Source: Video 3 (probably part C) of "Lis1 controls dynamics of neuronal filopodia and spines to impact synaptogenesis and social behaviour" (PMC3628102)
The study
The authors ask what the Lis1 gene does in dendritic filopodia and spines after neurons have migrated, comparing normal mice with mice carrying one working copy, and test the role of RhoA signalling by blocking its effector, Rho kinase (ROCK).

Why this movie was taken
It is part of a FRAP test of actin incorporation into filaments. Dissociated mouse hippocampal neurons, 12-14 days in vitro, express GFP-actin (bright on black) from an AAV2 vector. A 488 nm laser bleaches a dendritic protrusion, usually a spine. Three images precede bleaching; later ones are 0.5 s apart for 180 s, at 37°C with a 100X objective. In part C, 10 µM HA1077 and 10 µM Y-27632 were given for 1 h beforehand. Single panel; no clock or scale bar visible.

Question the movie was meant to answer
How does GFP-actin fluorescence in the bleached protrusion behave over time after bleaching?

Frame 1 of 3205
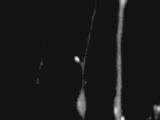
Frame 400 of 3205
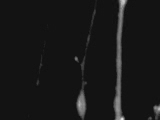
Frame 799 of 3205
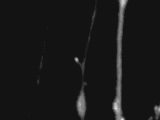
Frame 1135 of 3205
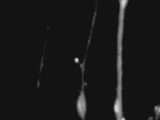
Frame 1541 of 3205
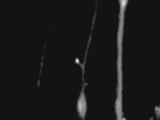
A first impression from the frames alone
A bright actin patch visits the same flank site four times at roughly similar intervals and withdraws the way it came. Seen: a bright GFP-actin patch sits at or near this flank at about frames 1-183, 730-1369, 2007-2189 and 2737-3101, and the site is patch-free between visits. Each watched withdrawal goes back along the shaft out of view. The sampled departures (about 200-270, 1400, 2200-2280 and 3100-3165) lie very roughly 800-1200 frames apart. That is about 27-40 s if the file holds 214 images at 0.5 s, or about 45-67 s if it spans 180 s. Dwell time varies more: the second visit lasts much longer than the third. The patch stays on one flank, and the bulge swells while it is there. Known: classical neuronal actin waves recur once or twice an hour and move mostly outward, as cited in the notes, so this is much faster and bidirectional. Inference: it may be an excitable, self-limiting actin assembly zone with a refractory period, a lateral ruffle sweeping back and forth, or a motile tip of another process crawling on the shaft. Four visits are too few to establish a true period.

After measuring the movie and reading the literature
Bright actin patch shuttles along a neuron branch
In one field from a drug-treated mouse neuron, a bright clump of actin came into view four times along one side of a thick branch and left again, in at least three cases clearly by sliding back out of the picture, with no proven rhythm and an unknown cause.

What cannot be shown comes first. This is one shaft in one field, cut by the image edge, without a membrane marker or perturbation. Cause, drug dependence and rhythm are untested.

What is seen: a thick GFP-actin-filled process carries a shoulder on its left flank near the lower image edge, and a bright patch visits it four times, at frames 1-223, 619-1465, 1999-2245 and 2665-3187. Its excess brightness is about 7-10 times the mean patch-free fluctuation. Neighbouring structures neither brighten nor move with it, so focus, lamp and stage motion are unlikely causes. Compression smears timing by one or two original images.

Two details change the first reading. The long second visit contains a withdrawal and a re-advance at about 1285-1340, making five outward excursions. With it, outer departures are 215, 860 and 915 frames apart; full departures alone (1242, 780, 942) look more even, but four events cannot establish a period. Second, in three of four exits the still-bright patch moves into the image edge, and peak brightness there is not lower than at the outermost point. Most of what is visible is therefore movement, not assembly and disassembly on the spot. The exception is the second exit, where the patch barely moves, dims within the measuring box and vanishes beside a codec artefact; fading there cannot be excluded. Integrated excess also rises in the later visits, against an unchanging object. The outline moves out by about 0.3-0.4 um while the patch is there, though the shoulder exists without it.

The file matches Fig 3C, Lis1+/- with ROCK inhibitors. Matching spine shapes by eye to the 20 s and 50 s panels suggests about 0.8-1 s per image, so the movie spans roughly 180 s. Departures are then about 45-70 s apart; slow advances run near 0.1 um/s and fast moves near 0.6-0.7 um/s, assuming the figure scale applies.

By eye, both sister movies, untreated Lis1+/+ and Lis1+/-, hold wandering bright actin structures (2 of 2), one plainly filopodial, but neither shows repeated flank visits (0 of 2). The likeliest reading is a motile actin structure, such as a one-sided ruffle or short protrusion, crossing the edge of the field; a tip of another process is a serious rival.

The source text and Fig 3 treat only the bleached protrusion, and Fig 3C crops this shaft out. Fast, spatially recurrent actin events in neurons up to about two weeks in culture (PMC12457675) and bidirectional dendritic actin blobs (PMC6168249) are already published. This is one more instance, with little left as new.

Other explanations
1. Local excitable, self-limiting assembly with a refractory period, about 12%. For: repeated visits to one site, plateaus, one exit (visit 2) that could be fading, integrated excess that rises in visit 4. Against: 3 of 4 exits are movements, irregular intervals, and a re-excursion without leaving view. A travelling excitable wave that starts off-field is not excluded.
2. Tip or growth cone of another process, or a swinging filopodium or spine head on the shaft, about 22%. For: fast moves, compact size (7-9 x 3-5 px FWHM), bright spine-like spots nearby, filopodial structure in 3A. Against: no separate neurite in log-contrast views, bulge contour continuous with the shaft. Not separable without a marker.
3. Focus, drift, illumination or codec artefact, under 5%. Against: other structures do not covary, drift is one-way, presence and absence persist over many frames. The codec does degrade timing and the visit 2 exit.
4. Effect of ROCK inhibition or Lis1 dose: not testable with one field per condition.

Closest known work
Nearest: PMC12457675 (opened, passages): cortical neurons with actin-GFP at 2 s intervals; brief local actin events, fast tracks averaging about 21 um/min on flat substrate, spatial recurrence of start sites, little change over two weeks. Same: label, time scale, recurrence, maturity range. Left as new: only a single-site trace of one patch shuttling on a hippocampal shaft flank under ROCK inhibition.
PMC6168249 (opened, passages): Drosophila dendrite actin blobs, 1-6 um, bidirectional and stalling, mean 1.4 um/min. Differs: species, marker, much slower.
PMC4805541 (opened, passages): DIV1 hippocampal waves that widen the shaft, 1-2 per hour, 2-3 um/min, nearly all anterograde.
PMC5741660 (opened, passages): waves on one or both sides of the shaft, 2-3 per hour, mainly anterograde.
PMC5372798 (opened, passages): inter-wave intervals of about 23-91 min.
PMC6669925 (opened, passages): F-actin patches in mature dendrites stay in place over 60 min; the patch here moves.

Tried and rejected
Stage motion or focus (no covariation). Codec as the source of the patch (persistent over many frames; codec limits timing and leaves visit 2's exit unclear). Absolute-threshold effect as sole cause of the bulge (gradient edge also moves, though it can be biased). True periodicity (five excursions, CV 0.59; the 5% figure for full departures is one of several measures tried). Assembly and disassembly in place for 3 of 4 exits. The 0.5 s clock (figure matching favours about 0.8-1 s per image). My automatic tracks in the sister movies: the 3B track jumps between two bright features, and the 3A edge is a threshold position in a field that itself moves; neither was drift-corrected, so they support mobility only qualitatively.

